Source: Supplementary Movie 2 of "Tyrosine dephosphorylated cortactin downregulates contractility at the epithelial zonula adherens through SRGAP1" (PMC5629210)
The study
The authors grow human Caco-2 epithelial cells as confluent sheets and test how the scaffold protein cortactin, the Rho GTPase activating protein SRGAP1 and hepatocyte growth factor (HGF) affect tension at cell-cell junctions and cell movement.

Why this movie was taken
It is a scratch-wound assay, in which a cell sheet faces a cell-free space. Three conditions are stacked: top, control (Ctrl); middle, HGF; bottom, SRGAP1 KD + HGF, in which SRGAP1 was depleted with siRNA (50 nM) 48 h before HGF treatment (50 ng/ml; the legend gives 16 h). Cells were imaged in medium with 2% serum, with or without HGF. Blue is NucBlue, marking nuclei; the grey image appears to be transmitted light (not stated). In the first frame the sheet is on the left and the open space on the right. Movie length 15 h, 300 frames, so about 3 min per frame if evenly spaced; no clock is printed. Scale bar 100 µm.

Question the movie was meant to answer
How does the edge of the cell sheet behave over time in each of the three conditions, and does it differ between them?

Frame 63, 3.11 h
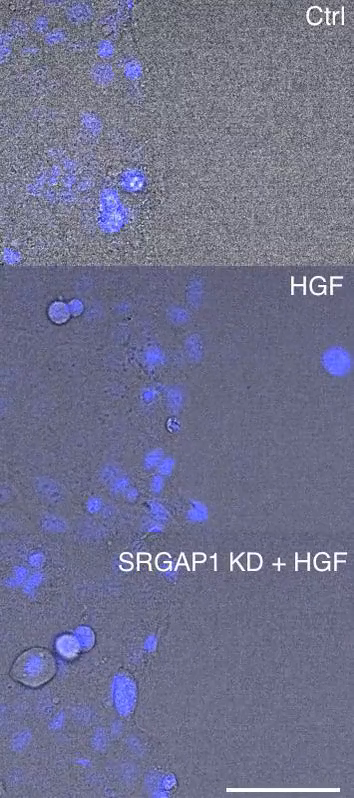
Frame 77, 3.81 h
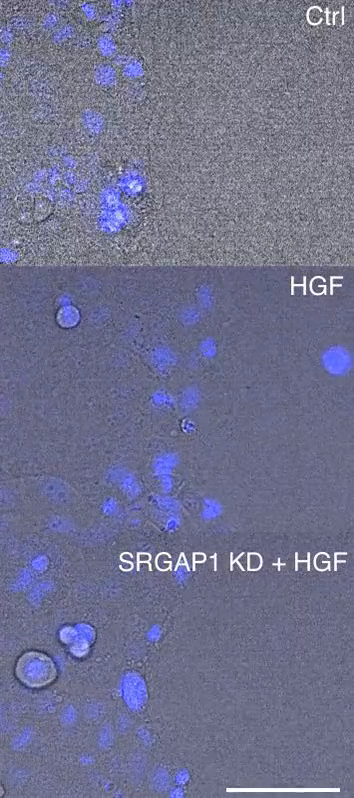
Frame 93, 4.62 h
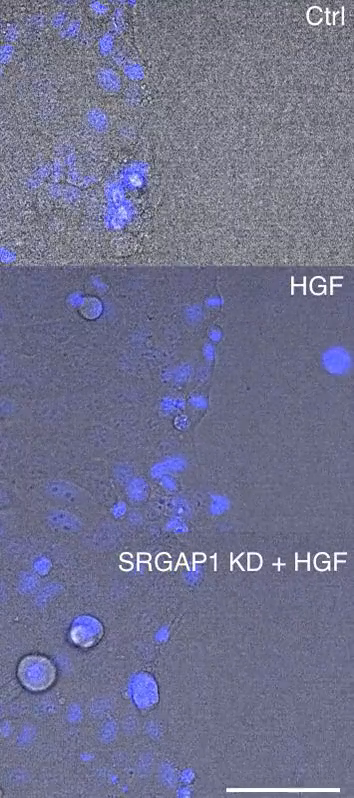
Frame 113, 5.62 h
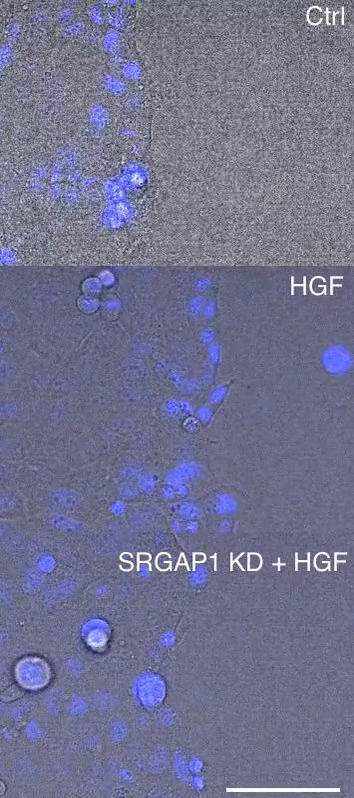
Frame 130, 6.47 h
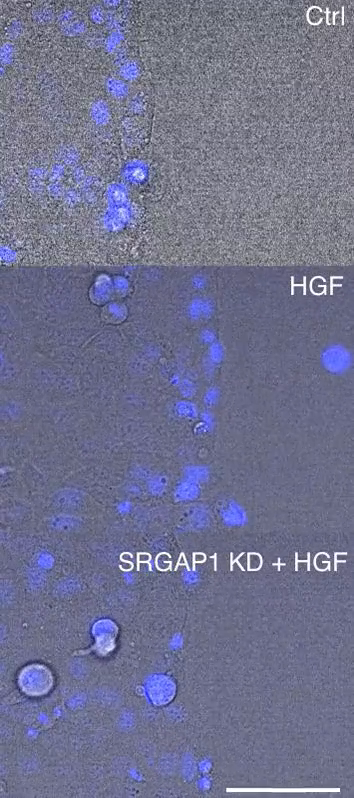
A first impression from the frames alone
Rounded cells gather into a cell-in-cell-like figure, then separate. Seen: one of two refractile cells splits into two bodies by about 3.2 h. By 4.2-4.7 h all three fit into one round outline, with a bright refractile body set inside a NucBlue-positive crescent. From about 5.1 h the bright body bulges out again, and by 6.4 h the complex is a peanut. Known: entosis needs E-cadherin contact and RhoA/ROCK contractility in the inner cell, and is favoured by mitotic rounding or matrix detachment. Inference: losing a Rho-family GAP could favour partial, reversible invasion of one rounded cell by another. The notes considered only compaction or overlap. Vertical stacking is the main rival, and the refractile pair in the HGF-only field also looks like one body at 3.4-4.3 h before two reappear.

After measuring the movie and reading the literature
Loose cells clump after division, then part again
In one event, a loose rounded cell over the sheet divides, its two daughters pack with a neighbour into one round body that looks like a cell inside a cell, and they come apart over the next three to four hours; daughters also clump without gene knockdown, and nothing in the movie shows that one cell swallowed another.

What this movie cannot do comes first: it has one focal plane, no membrane label and one loose cluster per HGF panel, so neither internalisation nor an effect of SRGAP1 can be tested. What follows is one event.

In the SRGAP1 KD + HGF field two round refractile cells sit over the sheet. The lower shows a bar-like NucBlue figure at frame 40 and is cleaved at frames 64-65, so the 'split' in the first note is most likely a division. The daughters stay beside the neighbour as a trefoil, and by 4.3-4.5 h all lie in one round outline. A bright disc then sits within a larger rim capped by blue; a bulge appears below from frame 98, a peanut from about 5.8 h, and two bodies stand side by side by 8.0-8.3 h. Three or more bodies return at frames 175-191. The observation stands.

Is it a cell inside a cell? The outline is 31.9-33.6 px, near the 32.5 px expected if both starting cells rounded into one sphere. That argues against overlap of unchanged spheres, but a compacted clump and an engulfed cell predict the same size. The neighbour's rim seems to widen and then narrow, which favours invagination, but its size beforehand depends on the fit (24.9-28.9 px). The blue crescent is weak evidence, because blue is clipped in roughly a third to a half of pixels.

Two comparisons favour compaction. Outside the neighbour at frame 166 the daughters form one outline of the mother's size. In the HGF-only field a round cell divides at frames 144-147 and its daughters become one smooth oval within about half an hour, then join a lobed clump. Against this, that oval is not a sphere and shows no disc-in-disc figure, so the match is partial. I put compaction with overlap at about 65% and reversible entotic invasion at 25%.

A link to SRGAP1 has no support. In the paper, knockdown in HGF brings junctional RhoA and recoil back to control level, not above it (Fig. 7), and does not change matrix adhesion (Supp. Fig. 10h). The paper does not mention such events. If it were entosis, its form would be familiar: post-mitotic entry of daughters is proved in 3D (PMC5505699) and 4 of 13 tracked inner cells left their hosts (PMC5624876). Labelled z-stacks, counted with and without knockdown and HGF, would decide.

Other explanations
1. Partial, reversible entotic invagination of one or both daughters, about 25%. For: mitosis plus detachment, nested outline, neighbour's arc larger then smaller, merged size as predicted. Against: a compacted clump predicts the same size; the pre-event arc is uncertain (24.9-28.9 px); bulge outside from frame 98; no vacuole seen; crescent partly clipping. Untestable here.
2. Vertical stacking of unchanged spheres, about 7%. For: separate defocus; in HGF-only one cell slips behind another with its blue still showing (visible sphere 21.5 -> 24.3-25.1 px, a check, so even that is not a pure stack of unchanged spheres). Against: unchanged spheres of about 25 and 26.5 px hardly give a round 32-33.6 px outline.
3. Dying or blebbing cells, fusion or failed cytokinesis, about 3%. For: processes at frames 126-145. Against: three or more bodies at frames 175-191.
Effect of SRGAP1 loss: no support. One KD event; related merging in HGF-only; no KD-without-HGF panel; knockdown of these loose cells unknown. In the paper KD + HGF brings junctional GTP-RhoA, NMIIA and recoil back to control level, not above it (Fig. 7), and leaves matrix adhesion unchanged (Supp. Fig. 10h), so no excess contractility over control is shown to drive invasion.

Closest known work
Nearest opened: PMC5505699, Durgan 2017: live DIC of cells entering neighbours during or just after mitosis; one or both daughters enter the same or different hosts, or one enters the other and both enter a neighbour; promoted by Cdc42 loss and RhoA; also in MCF7 and HCT116. Same: division first, two daughters plus a neighbour. Differs: adherent hosts, internalisation proved by 3D-CLEM. Left as new if this were entosis: only Caco-2 with SRGAP1 KD + HGF, unproved.
PMC5624876 (opened): in MCF7 monolayers 4 of 13 inner cells exited; crescent host nuclei. Same: exit. Differs: proven vacuole.
PMC9102690, PMC10907354 (opened), reviews: 12-18% of internalised cells released; p190A RhoGAP polarises RhoA. Differs: another GAP.
PMC10787830 (abstract only): Rnd3 loss induces RhoA/ROCK-dependent entosis.
No SRGAP1-entosis or Caco-2-entosis paper came up. A search on compaction of suspended doublets gave only general work, e.g. PMC6481720 (abstract only), and no matching description of post-mitotic clumping.

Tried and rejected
- Whole-complex thresholding took in the dark halo and nearby nuclei; areas not used.
- First arc fit jumped to the inner disc; outer-edge tracing still failed at frames 56, 79, 82, 94, 112 and 114. Frames 60-63 give 23.0-22.1 um in a check but 25.3-25.6 um in a check: method-dependent, so the neighbour's size before the event is uncertain.
- A check: the frame-162 lower-body fit (39 px) is wrong and discarded. The median it printed for that body is not used.
- Blue-minus-grey as a nuclear map, rejected after the clipping test. Dark frame 191 comes after separation and is silent on the key stage.
- HGF-only daughters: circle residuals 0.83-1.52 px, an oval and not a sphere, so the analogy to the KD sphere is loose.
- Movie 1 as a cell-in-cell count: no outlines.

